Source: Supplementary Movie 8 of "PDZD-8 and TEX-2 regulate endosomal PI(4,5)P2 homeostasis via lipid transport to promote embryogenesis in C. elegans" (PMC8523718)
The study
The authors use the one-cell C. elegans embryo to ask how cells control where the lipid PI(4,5)P2, normally enriched in the plasma membrane, is found. They remove lipid transfer proteins of the SMP family and PI(4,5)P2 phosphatases and film the embryos live.

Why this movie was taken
It follows one vesicle marked by the PI(4,5)P2 biosensor, to help identify its membrane. The embryo is an unc-26 mutant (no synaptojanin) also lacking all four SMP proteins (pdzd-8; tex-2; tmem-24; esyt-2), treated with RNAi against the phosphatase OCRL-1. Red is mCherry::PH-PLCδ1, which binds PI(4,5)P2; green is GFP::RAB-7, a late endosome marker. Three panels: green at left, red in the middle, merge at right. Spinning disc confocal, one frame every 5 s, 12 frames, with a clock in seconds printed from 0 to 55. The stated image size is 4.18 x 4.51 µm, which from the pixel dimensions appears to apply to each panel.

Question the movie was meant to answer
What is the relation between RAB-7 and this vesicle, and does it change during the recording?

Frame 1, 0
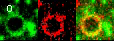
In the one-cell worm embryo, PI(4,5)P2 normally marks the plasma membrane, where PIP 5-kinases make it. Membrane taken in by endocytosis usually loses the lipid as 5-phosphatases such as synaptojanin and OCRL hydrolyse it, and endosomes later acquire RAB-7, the GTPase that in other cells recruits tethers for fusion with late endosomes and lysosomes. This embryo lacks UNC-26 and all four SMP proteins, which probably move lipids at membrane contact sites, and OCRL-1 is targeted by RNAi, so PI(4,5)P2 can persist inside the cell. The movie asks whether such a membrane has late endosomal identity.

At the start, a vesicle roughly 2 µm across carries PI(4,5)P2 around almost its whole limiting membrane, as the PH-PLCδ1 ring shows. RAB-7 already lines much of the same rim, weakly and unevenly, around a lumen that excludes it. Because this rim outshines the adjacent cytoplasm in places, some RAB-7 is probably on the membrane, although cytosolic protein around the vesicle could contribute. Beside it sits a much stronger RAB-7 body with little biosensor, probably a late endosome or a cluster of them. RAB-7 signal bridges the two, but one optical plane cannot distinguish close apposition from tethering or fusion.

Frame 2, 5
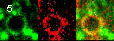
RAB-7 compartments are rearranging around the vesicle within seconds, while the vesicle keeps its size and its PI(4,5)P2. The strong RAB-7 body now presses against the vesicle's lower flank, with a second bright body just beyond it. Others lie above the vesicle and below it on the opposite side. Shifts of about half a micrometre in 5 s fit motor-driven transport or cytoplasmic flow, but a cluster separating or endosomes entering the focal plane could look the same. Nothing shows that any of them has fused with the vesicle.

RAB-7 on the vesicle's own rim is thinner but still traceable, and along one side it stands out against darker cytoplasm, strengthening the case for some membrane-bound protein. The thicker signal along the lower rim has faded, so part of it was probably neighbouring material. The PH-PLCδ1 ring still closes around the vesicle. A PH-PLCδ1 patch roughly 0.7 µm across now abuts the underside, brighter than the scattered noise and with little RAB-7. It is probably a separate PI(4,5)P2-bearing membrane, though a bud or tubule from the vesicle is not excluded.

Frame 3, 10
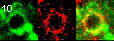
RAB-7 membrane is now gathered along the underside of the PI(4,5)P2 vesicle. A strong RAB-7 band about 1.5 µm long follows the lower rim and runs without a visible gap into the body on the lower flank. It overlaps the PH-PLCδ1 ring there, so the two membranes lie within the resolution limit of each other, or RAB-7 is on the vesicle itself.

Late endosomes docking and flattening against the vesicle would explain this best. The body that lay below the opposite side has gone from its place and may have joined the band, though it could equally have left the focal plane. Local recruitment of cytosolic RAB-7 is another possibility. Full fusion is not shown: both bright bodies remain distinct, and the rest of the rim has not brightened as strongly, whereas RAB-7 on one continuous membrane should spread around it, probably within seconds. The vesicle's PI(4,5)P2 ring persists at much the same size, so contact has not visibly stripped its lipid.

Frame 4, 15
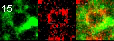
RAB-7 membrane has reorganised into one elongated compartment lying alongside the PI(4,5)P2 vesicle. The lower band and flank body now form a continuous straight bar, about 2.5 µm long, that grazes the vesicle's lower flank and extends beyond it. The second bright body has left its former place. It may have joined the bar, by fusion between late endosomes or by clustering below the resolution limit, or it may have moved out of view.

Because the bar runs straight rather than following the vesicle's curve, and most of it carries little PH-PLCδ1, it is probably a separate late endosome. This weakens the idea that the clock 10 band was RAB-7 recruited onto the vesicle. RAB-7 on the remaining rim is hard to separate from the cytoplasm, with no sign of spreading from the bar.

The vesicle has moved about 0.4 µm and the strong RAB-7 body has stayed against its flank, as at clocks 0, 5 and 10. They may be tethered, or flow may carry both. PI(4,5)P2 persists on the top and sides but is broken along the side facing the bar. The ring is also narrower, about 1.8 µm instead of 2.1 µm, and its lumen less dark. The focal plane has therefore probably left the vesicle's middle, a simpler explanation than local lipid loss.

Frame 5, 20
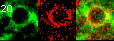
RAB-7 now surrounds the PI(4,5)P2 vesicle in an almost continuous rim, while the long compartment on its lower flank is gone. A compact RAB-7 body remains in contact, on the side where the bar was thickest. A strong RAB-7 body has stayed against this flank since clock 0 while the vesicle moved about 1 µm, which favours tethering or shared flow over a chance encounter. A second strong RAB-7 body, about 1.2 µm long, now abuts the opposite upper flank, so late endosomes probably contact the vesicle on two sides. The rim is clearer than at clock 15 and roughly follows the PH-PLCδ1 ring, which favours RAB-7 on the vesicle's own membrane.

Fusion could have delivered RAB-7 from the bar, which would then spread around the vesicle within this interval. However, the bar may simply have rounded up or left the focal plane. The ring has returned to about 2.1 µm with a darker, sharper lumen, so a cut nearer the vesicle's middle is the simpler reason for the clearer rim. Cytoplasm squeezed between the vesicle and neighbouring RAB-7-free organelles, perhaps yolk granules, may also contribute.

PH-PLCδ1 again lines the vesicle's lower side, so the gap at clock 15 was probably focus or noise rather than lasting lipid loss.

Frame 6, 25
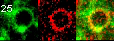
The vesicle now carries PI(4,5)P2 and RAB-7 together around most of its circumference, so its own membrane probably bears this late endosome marker. On the side away from the dense RAB-7 cytoplasm, RAB-7 forms a thin curved line with darker space on both sides, following the PH-PLCδ1 ring. The bright body has left that flank yet the line remains, so it is not simply glare from a docked neighbour. This strengthens the clock 20 reading, although a thin film of cytoplasm is not fully excluded.

The vesicle has moved nearly half a micrometre, its largest step so far, and the RAB-7 body on its upper flank has kept the same position against it. That fits a tether, or flow carrying both. A compact RAB-7 body about 1 µm wide now sits on the underside, overlapping the biosensor ring. It may be the flank body moved around the vesicle, about 1.6 µm in 5 s, which motors could achieve, or another late endosome that came into focus. Weaker RAB-7 remains at the edge of the field beside the old flank, so the flank body may instead have separated and slipped mostly out of view. The underside body remains a distinct mass, so fusion is not shown.

The vesicle keeps its size and an almost complete PI(4,5)P2 ring, strongest along the lower near side, arguing against lasting lipid loss.

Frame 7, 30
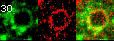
RAB-7 membrane stays attached to the underside of the PI(4,5)P2 vesicle, with the bright body at nearly the same place on the rim as at clock 25. This repeats the earlier behaviour of the flank body, in contact from clock 0 to 20, and of the upper body, which held from 20 to 25. Contacts lasting 5 s or more beside a moving vesicle favour tethering or shared flow over chance encounters, though two frames alone are slim evidence. The underside body has become less compact, with an extension pointing away from the vesicle and weaker RAB-7 linking it to a new spot on the lower near flank, toward the dense RAB-7 cytoplasm. It may be deforming or splitting, or a second late endosome may have arrived. It has not visibly flattened into the rim, so fusion remains unproven. The upper body no longer stands out from the surrounding RAB-7.

RAB-7 on the vesicle's far side is dimmer and more diffuse than at clock 25, but still traceable. A change of focus or noise could explain this as easily as RAB-7 leaving the membrane. The vesicle keeps roughly its size, and its PH-PLCδ1 ring persists with small gaps like those seen before, so there is no convincing PI(4,5)P2 loss.

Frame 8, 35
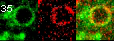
RAB-7 now encircles the PI(4,5)P2 vesicle as a smooth, almost unbroken ring, the clearest sign so far that RAB-7 is on the vesicle's own membrane. The rim is more even than at clock 30 because the bright body has gone from the underside while the far flank and top have recovered. Its typical brightness has hardly changed. It stands out against dark space inside and out on the underside and far flank, so a film of cytoplasm or an attached neighbour now explains it poorly.

A strong RAB-7 spot lies about 1 µm below the rim across a dark gap. It is close in size to the body that was docked, so that body probably detached, as the vesicle moved about 0.3 µm the other way. The contact at clocks 25 to 30 was then brief. Alternatively, the docked body fused and the spot is a different endosome, but the rim has not gained the RAB-7 that this should deliver. A cut nearer the vesicle's middle probably accounts for the clearer far flank.

PH-PLCδ1 still marks the rim, with a strong arc on the upper far side, so carrying RAB-7 has not visibly cost the vesicle its PI(4,5)P2.

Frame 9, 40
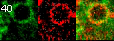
The vesicle keeps PI(4,5)P2 around almost its whole circumference, and RAB-7 still follows most of the same rim. RAB-7 has weakened mainly on the lower near flank, toward the dense RAB-7 cytoplasm, and slightly at the top. The far flank and underside are close to their clock 35 levels, so this is a local gap rather than loss of RAB-7 from the vesicle. The strong RAB-7 bodies below have gone from view, leaving only a weaker one at the edge of the field. A change of focal plane could explain both losses, although the bodies may also have moved away. No body bridges to the underside now, yet the rim there persists, which again argues that it does not depend on a docked neighbour.

The vesicle has moved 0.3 to 0.4 µm. On its far flank, a strong PH-PLCδ1 patch with little RAB-7 touches the rim and extends outward. This flank already carried extra PH-PLCδ1 at clock 20 and a bright arc slightly higher at 35, so the patch may be a lasting PI(4,5)P2-rich domain or attached membrane rather than a new arrival. A separate vesicle coming alongside, or a tubule from the vesicle, is also possible. The patch runs out of the field, so docking or fusion cannot be judged.

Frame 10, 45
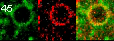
RAB-7 follows the PI(4,5)P2 ring in an almost continuous rim, because the weak stretches on the lower near flank and at the top have filled in. Elsewhere the rim is about as bright as at clock 40, so this is closure of a small gap, not a second acquisition of RAB-7. No strong RAB-7 body was docked there beforehand. The change therefore gives no evidence of fusion with a bright neighbour. Refocusing is the simplest reason, although recruitment of cytosolic RAB-7 could contribute.

RAB-7 membrane is also back nearby. A broad patch abuts the upper far flank, and a faint strand joins the underside to an elongated body about 1 µm away. The strand could be a late endosome's tubule, a tether site or a tubule from the vesicle, but equally cytoplasm squeezed between RAB-7-free organelles. Fusion is not shown.

The vesicle has drifted about 0.2 µm back toward this material, with its size and PI(4,5)P2 maintained. The PH-PLCδ1 patch on its far flank is weaker but still touching, so its fate remains unresolved.

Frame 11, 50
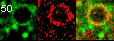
RAB-7 compartments have closed in on the vesicle again, and one now contacts its lower near flank, toward the dense RAB-7 cytoplasm. This body, about 0.7 µm wide, may be the elongated body from clock 45, drawn in along the faint strand that is no longer visible. That would fit a tether or motor-driven transport, though another endosome entering focus could look the same. Two more strong bodies lie nearby without touching. The vesicle itself has barely moved, so drift of the whole field does not explain the change.

RAB-7 on the underside forms a thin, continuous line with dark space on both sides, running from the docked body and following the PH-PLCδ1 ring. This again supports RAB-7 on the vesicle's own membrane. The body remains a distinct bulge, so contact is shown but fusion is not.

The PI(4,5)P2-bearing patch on the far flank is strong again, with little RAB-7. Contact across three frames, after similar signal on this flank at clocks 20 and 35, favours attachment, or a local domain of the vesicle, over a chance passage. The vesicle's size and PI(4,5)P2 are maintained.

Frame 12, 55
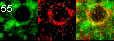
RAB-7 compartments have gathered into an elongated mass, over 1 µm long, against the vesicle's lower near flank. It probably combines the docked body from clock 50 with its outer neighbour, by clustering or fusion, though new endosomes entering focus could look the same. A smaller, strong RAB-7 spot sits where the mass meets the vesicle and tapers along the rim. It may be a late endosome flattening on contact or a RAB-7 domain of the vesicle itself. RAB-7 patches have also strengthened against both upper shoulders. The rest of the underside has not brightened clearly, so mixing of the membranes is not shown.

The vesicle has moved only about 0.1 µm, keeping its size. RAB-7 and PH-PLCδ1 still trace much of its rim, with weak stretches probably from focus or noise. The PH-PLCδ1 patch still marks the far flank, though less strongly, so its contact has now lasted four frames. This favours an attached membrane or a local PI(4,5)P2-rich domain over a passing vesicle.

Across 55 s, late endosomes repeatedly contact and leave a vesicle that itself appears RAB-7-positive and retains PI(4,5)P2. RAB-7 was already traceable at the start and shows no lasting gain, so the movie supports late endosomal character but does not show its acquisition.

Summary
PI(4,5)P2 is normally concentrated at the plasma membrane, and phosphatases remove it from internalised membrane as endosomes mature. Here synaptojanin and the SMP proteins are missing and OCRL-1 is targeted, which probably lets the lipid persist on internal membranes. One vesicle about 2 µm across keeps PH-PLCδ1 around much of its rim for 55 s; the gap at clock 15 coincides with a narrower ring, so it is probably a focus effect. RAB-7 lines the rim from the start and stays about 1.5 to 1.7 times as bright as the surroundings, with local weak stretches at clocks 15 and 40.

Strong RAB-7 compartments, probably late endosomes, rearrange beside it. One stays against the same flank from clock 0 to 20 while the vesicle moves about 1 µm, forming part of a bar at 15. Another abuts the opposite upper flank at 20–25, a third sits on the underside at 25–30 and then lies 1 µm away, and new contacts appear at 50–55. The vesicle ends about 1.3 µm from its start without obvious growth or shrinkage. Motors or cytoplasmic flow could drive these movements, and focus changes contribute to some apparent arrivals and losses.

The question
The movie answers partly. RAB-7 follows the PI(4,5)P2-bearing rim in nearly every frame, best at clocks 25, 35, 45 and 50, where parts of it form a line with darker space on both sides. The vesicle therefore probably carries RAB-7 and has late endosomal character, although cytosolic RAB-7 may contribute. Brighter RAB-7 compartments also contact it repeatedly, some for 5 to 20 s. These contacts change, but the rim shows no lasting gain or loss. Because RAB-7 was already present at clock 0, its acquisition is not shown. Fusion is not shown either, since no neighbour visibly merges and leaves a lasting change. RAB-7 need not be the only identity: in the study's companion movies, other PI(4,5)P2 vesicles of this genotype carry RAB-11.1 in a strong ring, and RAB-5 to varying degrees.

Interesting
First, neighbouring RAB-7 bodies have PH-PLCδ1 close to the background level, despite sharing the same cytoplasm. The large vesicle may differ in origin or mix endosomal identities, or another phosphatase may clear the smaller bodies. In fly cells lacking OCRL function, large PI(4,5)P2 vacuoles largely lack endosome markers (PMC6408333), so misplaced lipid can accompany altered identity. Confidence in the difference is fairly high here, and low in its cause. Imaging RAB-7, RAB-5 and RAB-11.1 together on the same vesicles would test mixed identity.

Second, contacts can last and move with the vesicle, yet end without visible mixing. They could be tethering that fails to reach fusion, brief fusion or shared flow; confidence in any one is low. Faster volumetric imaging, with photoactivatable GFP::RAB-7 switched on in one body, would show whether protein passes to the vesicle. Depleting HOPS subunits would test whether tethering matters.

Third, a PI(4,5)P2-rich, RAB-7-poor patch marks the far flank from clock 40 to 55, weakest at 45, and that flank already had extra PH-PLCδ1 at 20 and a bright arc at 35. It could be an attached membrane, a tubule or a local lipid domain. Confidence that it stays with the vesicle is moderate. Volumetric or correlative electron microscopy could distinguish these.

